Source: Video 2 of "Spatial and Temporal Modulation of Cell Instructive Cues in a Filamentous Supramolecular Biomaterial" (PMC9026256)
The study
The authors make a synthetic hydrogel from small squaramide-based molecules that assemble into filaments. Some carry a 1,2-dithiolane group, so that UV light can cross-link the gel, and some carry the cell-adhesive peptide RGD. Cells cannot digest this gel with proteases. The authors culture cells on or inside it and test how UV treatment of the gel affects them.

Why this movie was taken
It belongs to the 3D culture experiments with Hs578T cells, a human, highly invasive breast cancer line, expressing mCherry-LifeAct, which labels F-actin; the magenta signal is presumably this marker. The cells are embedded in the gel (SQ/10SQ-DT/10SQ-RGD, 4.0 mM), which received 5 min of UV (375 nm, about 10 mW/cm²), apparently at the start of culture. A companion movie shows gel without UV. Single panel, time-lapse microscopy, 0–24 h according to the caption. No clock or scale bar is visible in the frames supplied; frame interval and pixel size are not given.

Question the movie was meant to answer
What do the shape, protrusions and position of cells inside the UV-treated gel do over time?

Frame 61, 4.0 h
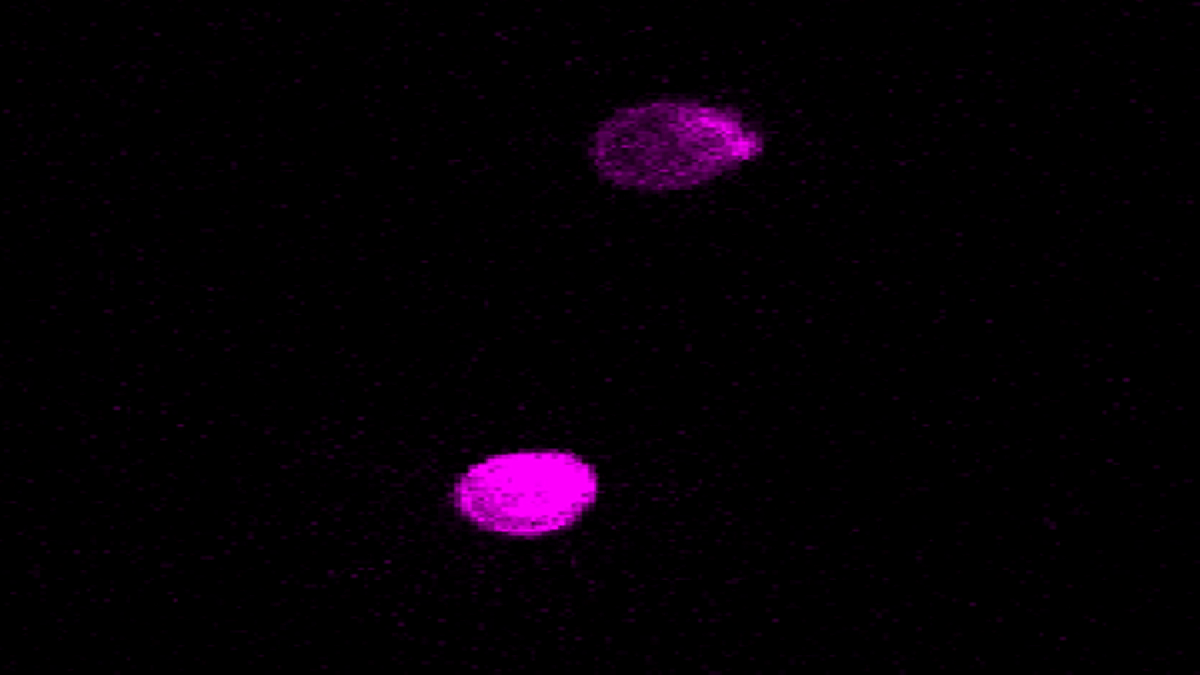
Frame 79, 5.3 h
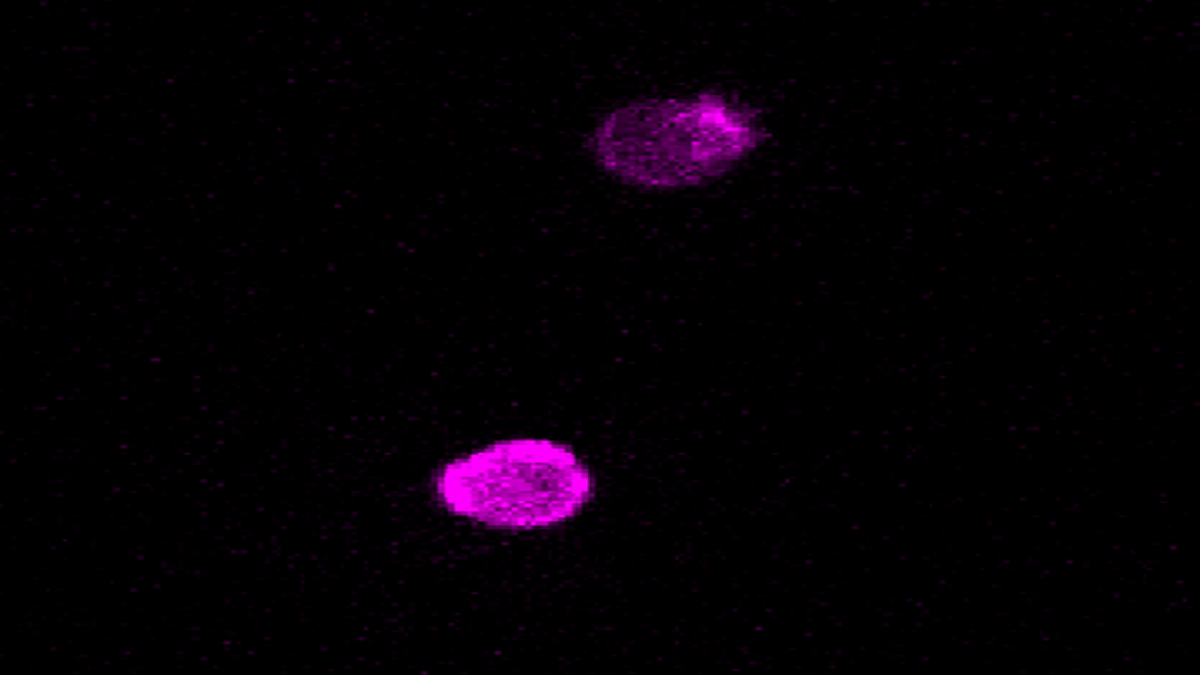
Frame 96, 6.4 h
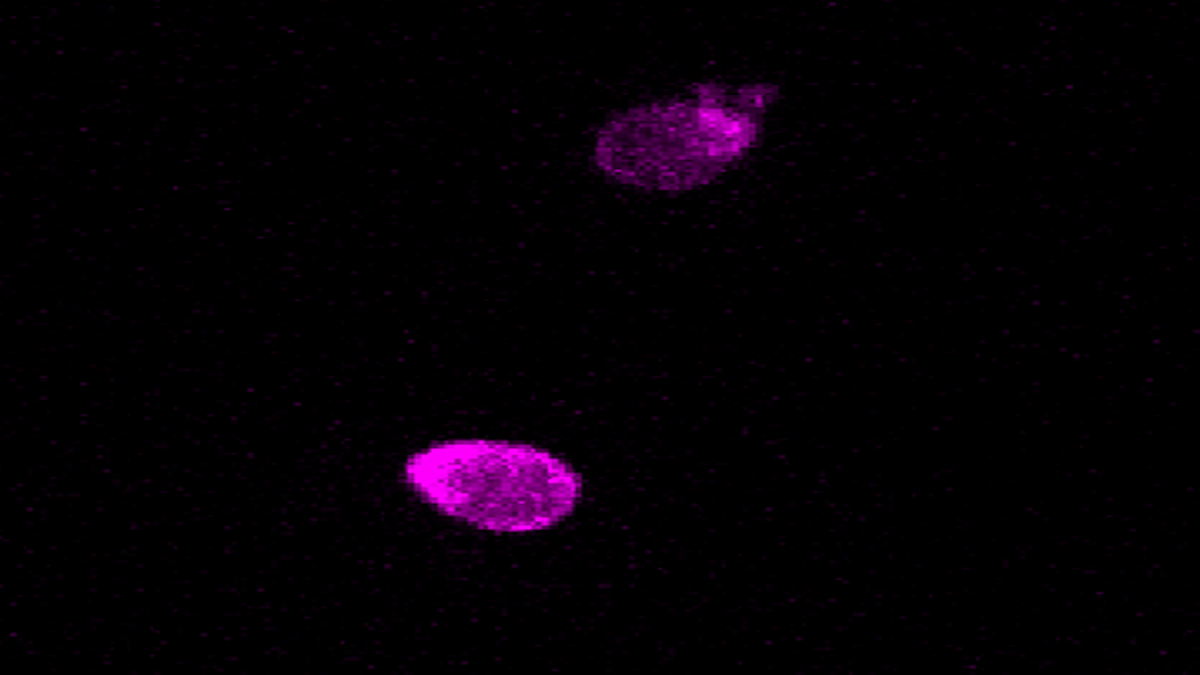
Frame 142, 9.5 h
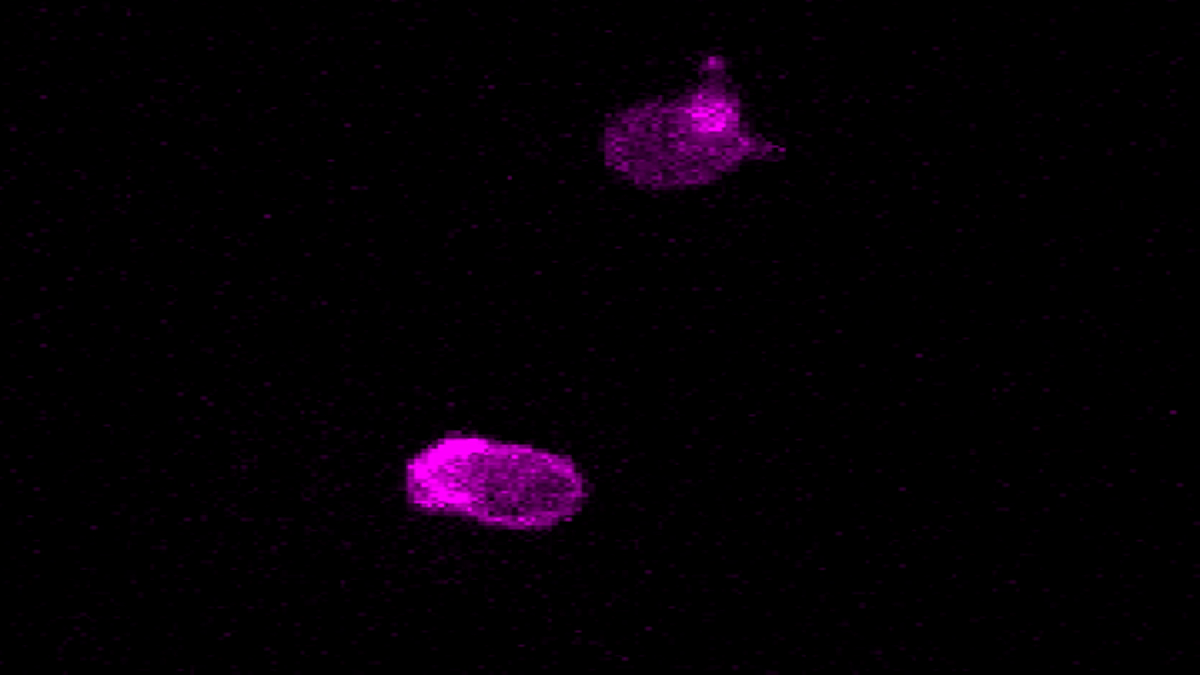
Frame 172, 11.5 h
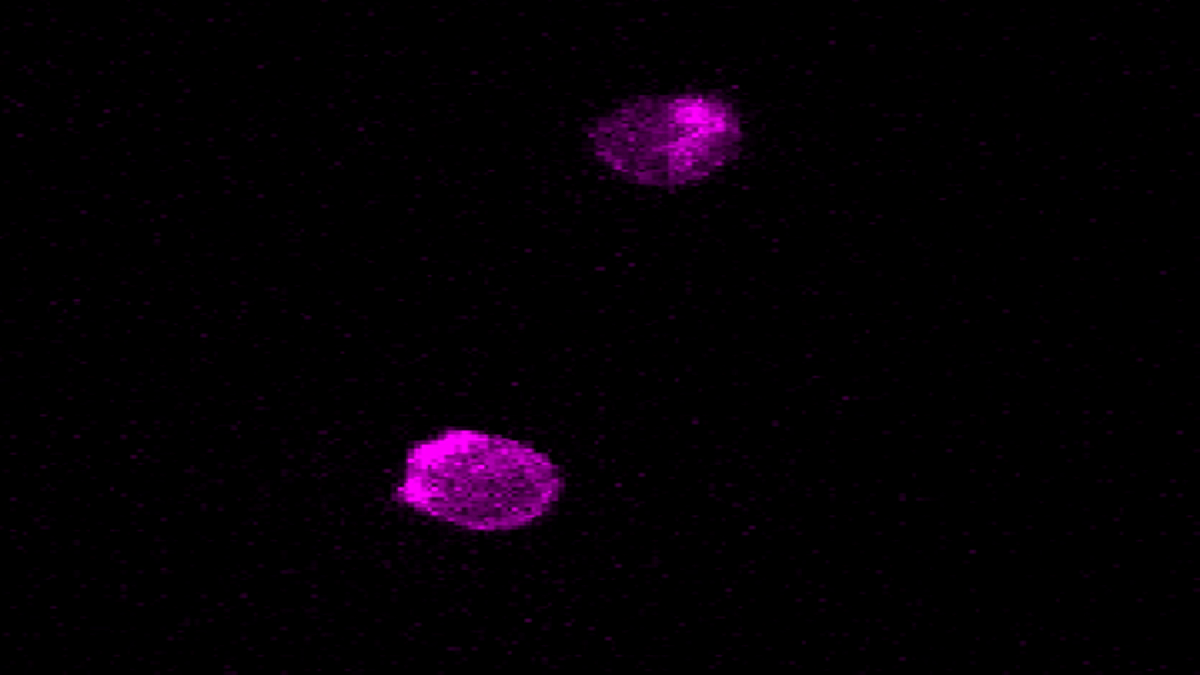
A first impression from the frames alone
The body makes a slow excursion toward its neighbour's side and then returns past its starting level. Seen: from about 3.4 to 16 h the body shifts toward the neighbour's side by about a quarter of its own width along that axis. From about 19 to 24 h it moves back and ends slightly beyond its start on that axis, while keeping a smaller sideways shift. The neighbour's body stays put, so stage drift is unlikely. Net displacement hides this round trip. The outward shift overlaps the periods when the actin pole faces that side, and the return follows loss of the cap (17.1-17.8 h) and movement of the focus to the opposite corner. Inference: the cap may have held the body displaced against elastic gel, with recoil once actin weakened. The lag of hours and the slight overshoot fit pure recoil poorly and leave slow gel creep, pulling toward the new pole or settling possible. Motion continues after the last visible knob is lost at 22.4 h, which argues against that knob being the sole cause.

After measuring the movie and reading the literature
Trapped cell's body trails its actin patch
One round cancer cell that could not travel through a stiffened gel shifted by about a quarter of its width toward the side rich in actin, stayed there for hours and came back as the actin left that side, as if held on a slow spring; its neighbour did not do the same.

What is untested comes first. The movie has no beads, depth or drug treatment, so forces and cause are inferred, and only one of its two cells shows the effect.

The excursion itself is real. After removing repeated frames and the sideways stretch, two outline methods put the bright cell's centre 23 px, or 0.23 diameters, nearer its neighbour at 15-17 h than at the start, 2 px past the start by 22 h and 7-8 px past it at the end. Near and far edges move together. The neighbour does not follow, which excludes drift. Sideways the cell stays displaced by 16-21 px. The motion is uneven: 14 px outward by 5.4 h, a further step at 15 h, and 16 px of the return between 20.0 and 21.6 h.

The first reader suggested that an actin cap held the body against elastic gel, but thought that the hours of lag and the overshoot fit recoil badly. A single recoil starting at cap loss does fit badly. So does simple crawling toward the pole: the body moves toward it in 7 of 8 outward hours but in only 1 of 6 return hours. What fits better is a slow spring. Position, rather than velocity, follows the pole on both axes, best with a 2 h delay (r about 0.85, or about 0.9 with a second measure). A pole-driven model with a restoring term and a 2.5 h time constant leaves 3.5 px of error, against 7.0 px without it. Overshoot then reflects the pole crossing to the other side, and the missing sideways return reflects a pole that stays left.

Several results count against this. The neighbour's position does not track its pole (13 of 31 shifts are as good). The bright cell's match is reached by 1 of 31 shifts, but these slow curves give few independent tests, and the velocity test was not significant. The model was chosen after the data were seen, and the 20-21.6 h jump is more abrupt than it predicts. Actin signal drops during that jump, so weakening or adhesion failure may contribute, and tilt is not excluded.

Companion movies add little: 0 of 1, 0 of 3 and 4 of 7 long tracks make round trips, only one being a round cell with a move of similar size.

The paper shows stills of UV-treated cells in deformed cavities, unable to migrate (Fig. S28D), and tracks for other conditions (Figs 5, S29), but not this round trip. The nearest study, PMC6175826, describes round, mostly non-migrating cells in low-plasticity gel. New here is one cell whose body trails its actin pole and returns. Beads and a myosin or actin inhibitor would test the spring.

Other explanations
1. Active crawling toward the re-oriented pole, without restoring force (about 12%). For: 7 of 8 outward hours. Against: 1 of 6 return hours, the main 16 px return is nearly perpendicular to the pole (cosine 0.16), and the fit is twice as bad.
2. Single recoil set off at cap loss, 17-18 h (about 8%). For: 3.5 px of return starts then. Against: rms 2.35 px with a 35 h time constant, against 1.20 px for a step at 20.5 h plus slope; free onset gives 1.87 px. The step fit also shows that the 16 px jump is more abrupt than a smooth 2.5 h relaxation predicts, so late adhesion failure may contribute.
3. Cell weakening, shifting passively in an enlarged pocket (about 15%). For: signal falls from about 101 to 75 during the fast return, in this cell only. Against: it still extends and withdraws a knob at 21-22 h. The pocket is not visible here.
4. Tilt, roll or depth motion in projection (about 8%). For: Methods use 10 um z-steps and maximum projection, though their 5 min/16 h settings do not match this movie. Against: stable edge sharpness and nearly stable width; not excluded.
5. Chance agreement of two slow curves (about 5%), drift or threshold artefact (about 2%).

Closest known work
PMC6175826 (opened, passages read; figures and movies not viewed) is nearest: LifeAct MDA-MB-231 in non-degradable gels; in low-plasticity gels cells are round and mostly do not migrate, actin puncta form, and matrix displacement is mapped. Same class of cell and gel behaviour. Left as new: a whole-body out-and-back shift of a non-migrating cell that trails its actin pole by about 2 h.
PMC6414652 (opened, passages read): matrix stretch, adhesion failure and sudden recoil drive cells forward in fibrous matrices. Same idea of stored elastic strain; differs in fibres, forward direction and use of beads.
PMC9026256 (source, opened): cavity and failed invasion in stills; no round trip for this condition.
Seen only as search openings, not opened: PMC4328143, PMC4522647, PMC6627020.

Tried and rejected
Changed after re-testing: my earlier reading, crawling toward the new pole on return, is dropped (1 of 6 return hours), and the claim that several si_005 cells repeat it is narrowed to 1 similar round cell of 7 tracks. Rejected: drift, outline threshold, looped frames. Single recoil from cap loss fits poorly. A check included looped end frames in companion movies and is superseded by checks. A check ran out of memory part-way. Not resolved: native pixel size in companion movies (no clear period). Central-strip edges are unreliable in the last dim hour, so overshoot rests on circle fits. No scale bar: if the cell is 21-28 um wide (Fig. S26), the excursion is about 5-6.5 um, an inference.

